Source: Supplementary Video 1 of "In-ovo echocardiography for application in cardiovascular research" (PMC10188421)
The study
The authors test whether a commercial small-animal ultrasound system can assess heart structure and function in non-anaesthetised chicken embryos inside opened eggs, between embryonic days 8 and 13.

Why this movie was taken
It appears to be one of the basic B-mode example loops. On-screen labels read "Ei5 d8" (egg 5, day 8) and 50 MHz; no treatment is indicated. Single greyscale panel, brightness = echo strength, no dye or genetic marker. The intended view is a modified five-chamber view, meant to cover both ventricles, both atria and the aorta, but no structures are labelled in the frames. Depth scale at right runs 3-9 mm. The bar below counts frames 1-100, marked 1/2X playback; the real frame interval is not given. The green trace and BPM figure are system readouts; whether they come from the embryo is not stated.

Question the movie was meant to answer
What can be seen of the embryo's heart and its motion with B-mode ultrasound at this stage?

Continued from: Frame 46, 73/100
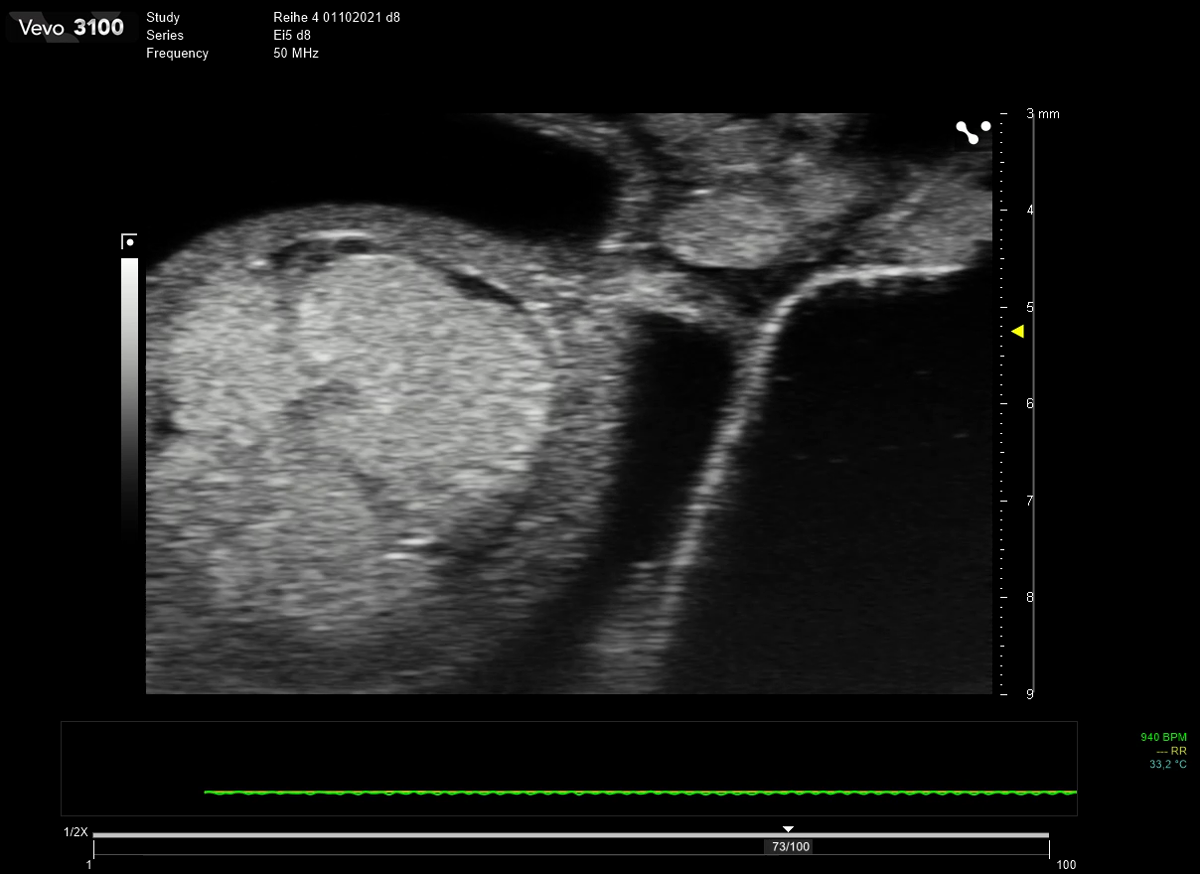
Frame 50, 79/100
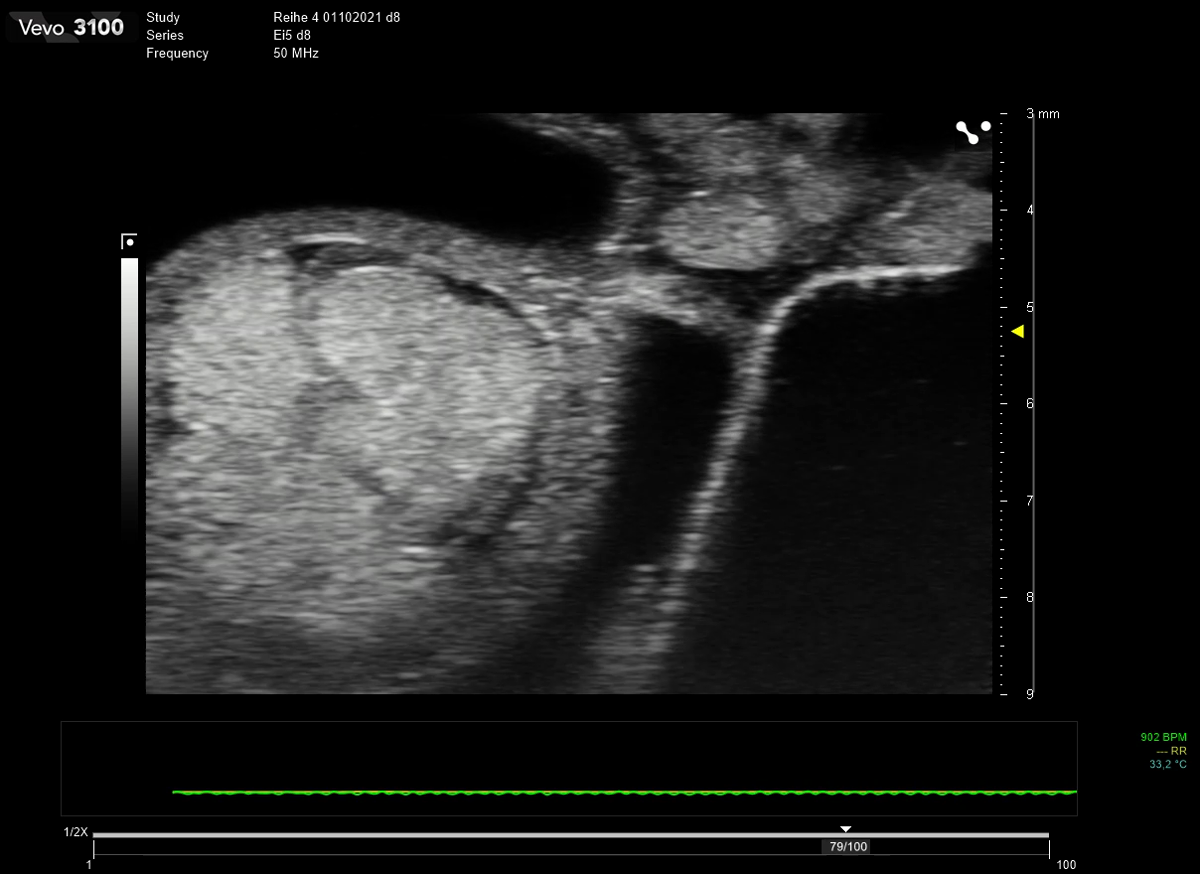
The presumed ventricle completes its ejection while the presumed atrium keeps storing incoming blood, as at 23-29/100 and 49-55/100. Its outer edge and lower flank draw in by a further 0.15 mm, with little change after about 77/100. Its top sinks about 0.13 mm, part of it shared with the body wall, which settles by about 0.05 mm. The crescent above deepens with pericardial fluid, and the flank gap lengthens, again with a duller strip inside it that may be thickened wall. The atrium fills out toward the ventricle by about 0.1 mm and rises into the space left, pushing the seam over.

Deeper, blood-like speckle becomes broader and more even, and the rounded border I stressed at 73/100 blurs, so that outline was transient and is weaker evidence for a separate chamber than I suggested. The oblique dark line strengthens between this speckle and the ventricle, as closed atrioventricular tissue should during ejection. If that reading is right, it should fade when relaxation begins; through-plane rotation could still produce it. The central tissue arches again and compacts without marking a new phase, and the curved line of echoes beneath the superficial lobe reappears, as in the two earlier ejections.

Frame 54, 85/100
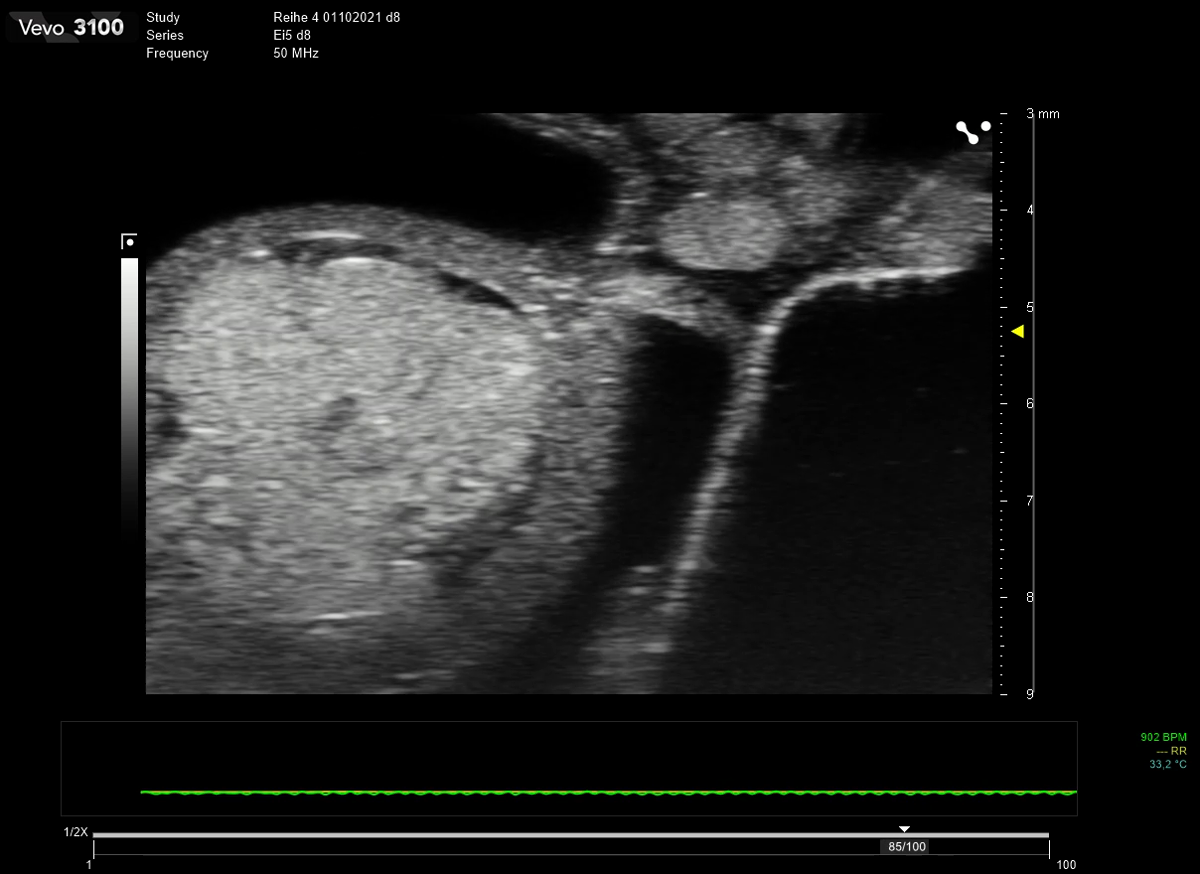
The presumed ventricle passes from ejection into early relaxation for the third time, about 25 clock frames after the turn at 57-60/100. The test I set at 79/100 is met: the oblique dark line on the ventricle's deeper side survives at 80/100, breaks up by 82/100 and is gone by 84/100. The seam beside the atrium fades too, leaving nearly continuous blood-like speckle around a compact central patch. Atrioventricular cushions parting as ventricular pressure falls would explain this, although rhythmic rotation through the plane would also repeat every beat.

The ventricle starts to enlarge as the line goes: its lower flank moves out by about 0.07 mm by 82/100 and nearly 0.2 mm by 85/100. The passage and the inflow therefore appear together, and the frames are too few to say which leads. Filling is still partial. The top rises about 0.1 mm by 85/100, half of it shared with the body wall, and pericardial fluid still lies over the shoulder. The atrium remains nearly full, so its contraction, the main filling step, has hardly begun.

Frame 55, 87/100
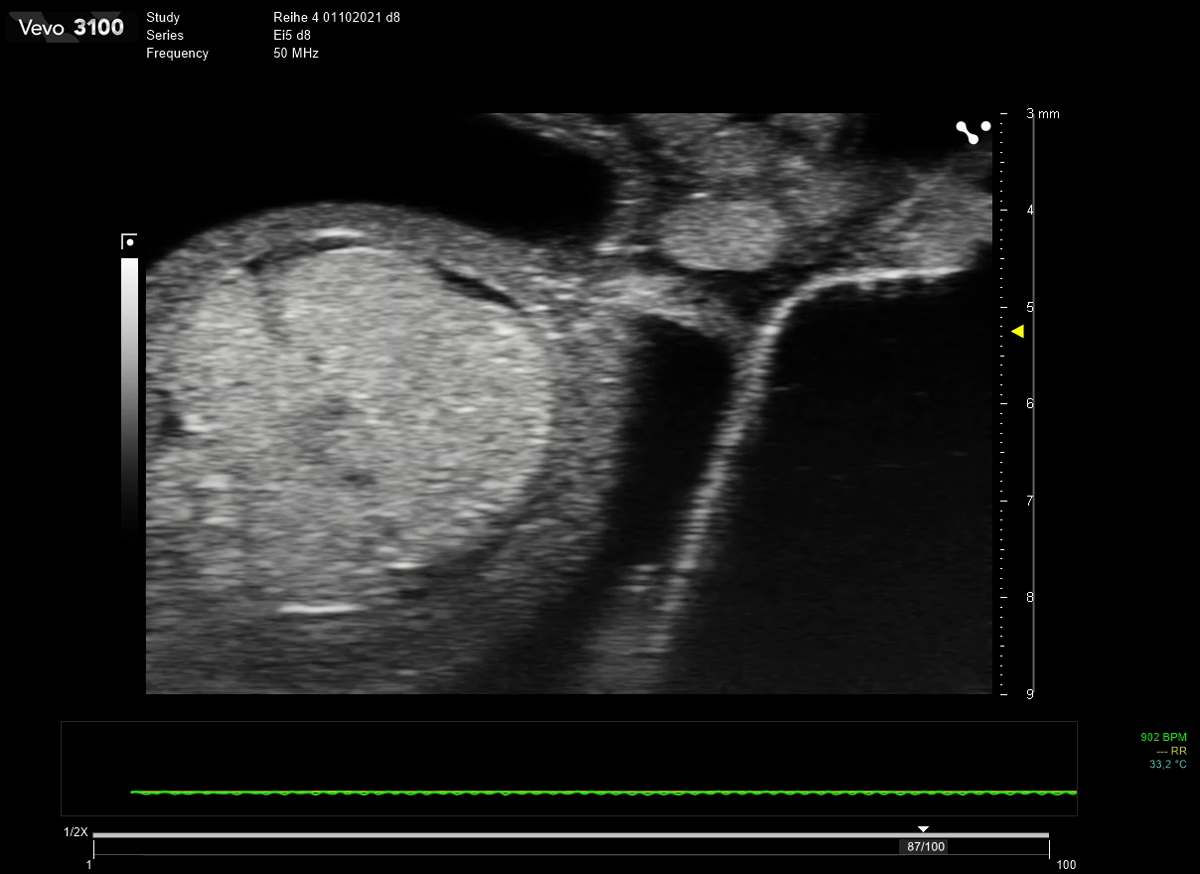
The presumed atrium contracts again and the presumed ventricle takes its main fill, about 25 clock frames after 60-62/100. This fourth exchange points to a steady rhythm. Within two clock frames the ventricle's lower flank swells outward by 0.2-0.3 mm into a smooth convex edge, and its top rises about 0.1 mm. Fluid is probably displaced as the flank gap narrows, though a pocket stays over the shoulder.

The atrium's border with the ventricle is pushed back by roughly 0.3 mm, and a dull seam, probably myocardium, reappears beside the ventricle's superficial lobe. Its upper border has only begun to retreat. The deep-border echo brightens and starts toward the body wall, so the deeper chamber may be contracting and adding blood as well, unless rotation exaggerates the swelling.

The central patch spreads and small clefts appear, but the oblique line lost by 84/100 has not clearly returned. Its absence during filling fits parted atrioventricular cushions; if so, it should reappear before the next ejection.

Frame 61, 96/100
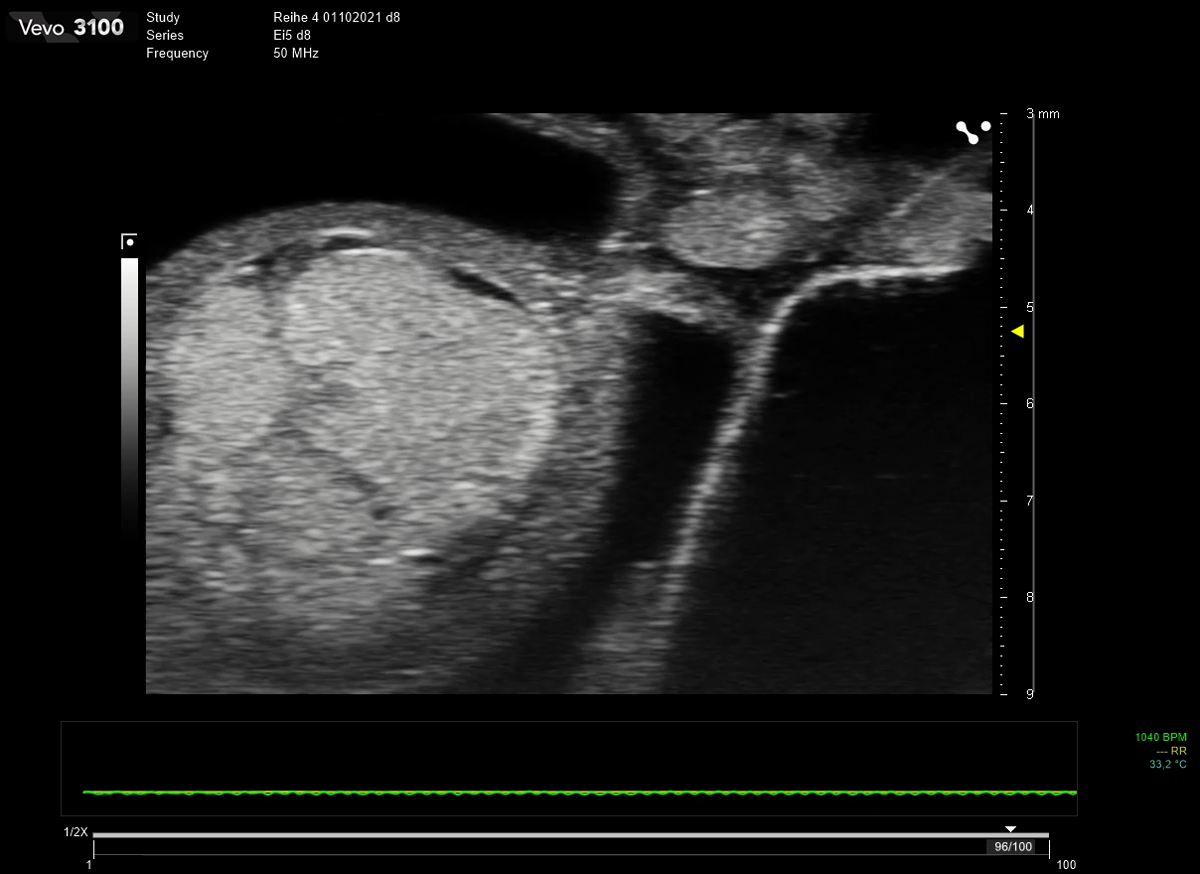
The presumed atrium ends its contraction and refills while the presumed ventricle is fullest, then the ventricle begins to shrink: the fourth pass through this sequence. The atrium stays drawn in until about 90/100, with dull, probably myocardial, tissue above it. The deep-border echo moves about 0.2 mm toward the body wall by 90/100, so the second presumed atrium contracts with the first. From 91/100 the first atrium rounds up and broadens, and blood-like speckle deepens in the other as its border echo fades, consistent with both refilling. The ventricle stays convex until about 93/100. By 96/100 both the side facing the atrium and the lower flank have drawn in by roughly 0.2 mm, so ejection is probably starting.

The prediction from 87/100 holds: the oblique line reappears at 91/100 and is continuous by 94-96/100, before clear emptying. Atrioventricular cushions meeting as ventricular pressure rises would explain this order, though rotation repeating every beat still could.

The readout climbs from 902 to 1040 BPM while this cycle keeps its roughly 25-frame spacing, further evidence that it does not track the heart.

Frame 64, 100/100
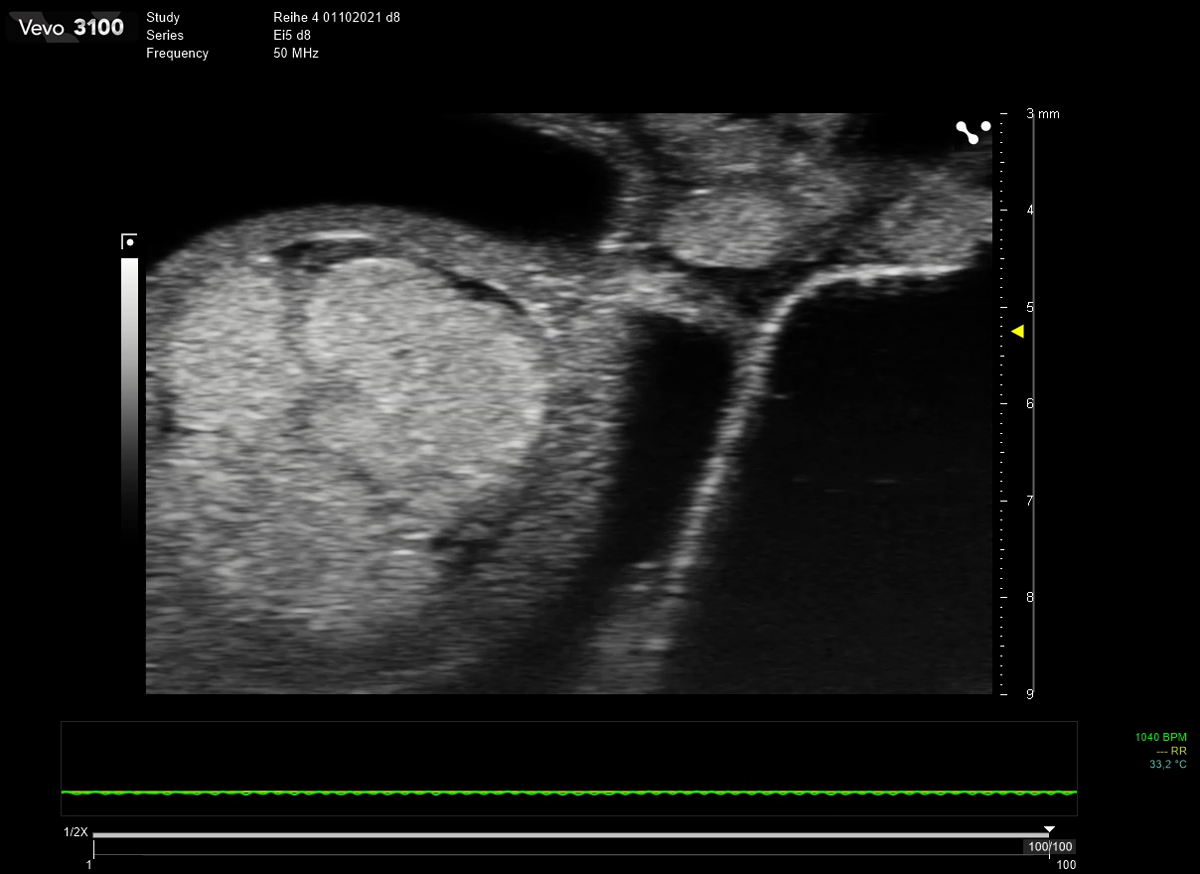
The presumed ventricle now ejects for a fourth time while the presumed atrium keeps filling, about 26 clock frames after 71-73/100, confirming that ejection was starting at 96/100. The ventricle narrows by roughly 0.3 mm, a little more on the side facing the atrium, and its top sinks about 0.13 mm, while the body wall follows by only about 0.04 mm. The atrium rises, and the seam between them widens. Pericardial fluid spreads over the ventricle's shoulder, and a pocket opens at its deep flank, where the paired echoes shift about 0.1 mm toward the body wall.

The oblique line stays visible to the last frame. It is slightly fainter at 100/100 than at 99/100, but no fainter than at this point in earlier beats, so it agrees with atrioventricular cushions staying closed during ejection. Blood-like speckle beyond it becomes more even, consistent with a second atrium filling.

The loop ends mid-ejection. Echo contrast resolves a regular alternation between two presumed atria and the ventricular region, with a faint line dividing that region in late ejection. No aorta, outflow or valve leaflet is resolved, so chamber names remain inferred.

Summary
The heart works as an alternating pump. A presumed atrium stores incoming blood while the presumed ventricle ejects, then contracts to complete ventricular filling. Echo-bright blood, probably from strongly scattering nucleated red cells, shows these exchanges without a label; its speckle changes from frame to frame while that of the body wall persists. The ventricle took its main fill near 9-13, 35-38, 60-63 and 85-88/100, as the atrium drew back within a few frames. A deeper chamber's far wall moved about 0.25 mm inward at the same times, so two atria probably contract together. Ejection followed at about 18-27, 44-52, 68-78 and from 94/100; the loop ends during the fourth. A smaller early refilling (about 29-34, 55-59 and 80-84/100) came before each later atrial contraction. The cycle lasted about 25 clock frames throughout. Most of the space given up over the ventricle's top opened as a probably fluid-filled pericardial crescent. The overlying body wall followed by only about 0.08 mm per beat, against about 0.25 mm for the ventricle's top. Along the flank, thickening wall may share the gap with fluid. Rotation through the plane could exaggerate these changes.

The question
Largely answered for motion, partly for anatomy. B-mode shows a rhythmically beating heart, blood-filled compartments, duller tissue between them, pericardial spaces and the order of filling and emptying. Filling is clearest at 35-38, 60-63 and 85-88/100, and ejection at 19-23, 46-52 and 71-77/100. I could follow a presumed atrium, a second one behind the oblique line, and a ventricular region around a central patch where they all meet. In late ejection a thin curved line of steady echoes divides the ventricular region into a superficial lobe and a larger cavity. They may be the two ventricles with a septum between them. That would approach a four-chamber layout, but walls are not as clear as in the companion loops, where thick ventricular walls and a septum stand out. No aorta, outflow or valve leaflet is resolved, so names are inferred from timing. The 894-1040 BPM readout is not credible. The trace advances at the same rate per frame in the companion loops, where it carries a regular ripple. If that ripple is 50 Hz mains pickup, a clock frame lasts about 10.7 ms and the heart beats about 220 times per minute.

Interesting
First, atrial contraction restores roughly 60-80% of the ventricle's lost size, measured at its top, outer edge and flank, after a smaller early phase. This could mean a stiff or slowly relaxing ventricle that depends on its atria; in day 4-5 chick hearts, ventricular expansion also occurs mostly with atrial contraction (PMC8298253). I am moderately sure; pulsed Doppler of inflow could compare the early and atrial waves.

Second, an oblique line between the ventricle and the deeper chamber appears around full volume, is strongest late in ejection and fades in early relaxation (present at 80/100, gone by 84/100, back from 91/100). It could be atrioventricular cushions closing and parting. My confidence is moderate; colour Doppler, adjacent planes and matched histology would separate this from rotation.

Third, during ejection the oblique line and the paired deep echoes each move about 0.2-0.25 mm, and the seam beside the first atrium 0.4-0.5 mm, toward the ventricle, while both presumed atria fill. Ventricular contraction may pull on the atrioventricular plane and help draw venous blood in. This is a guess, since venous pressure alone could fill the atria; tracking the plane in 4D alongside venous-flow Doppler would test it.

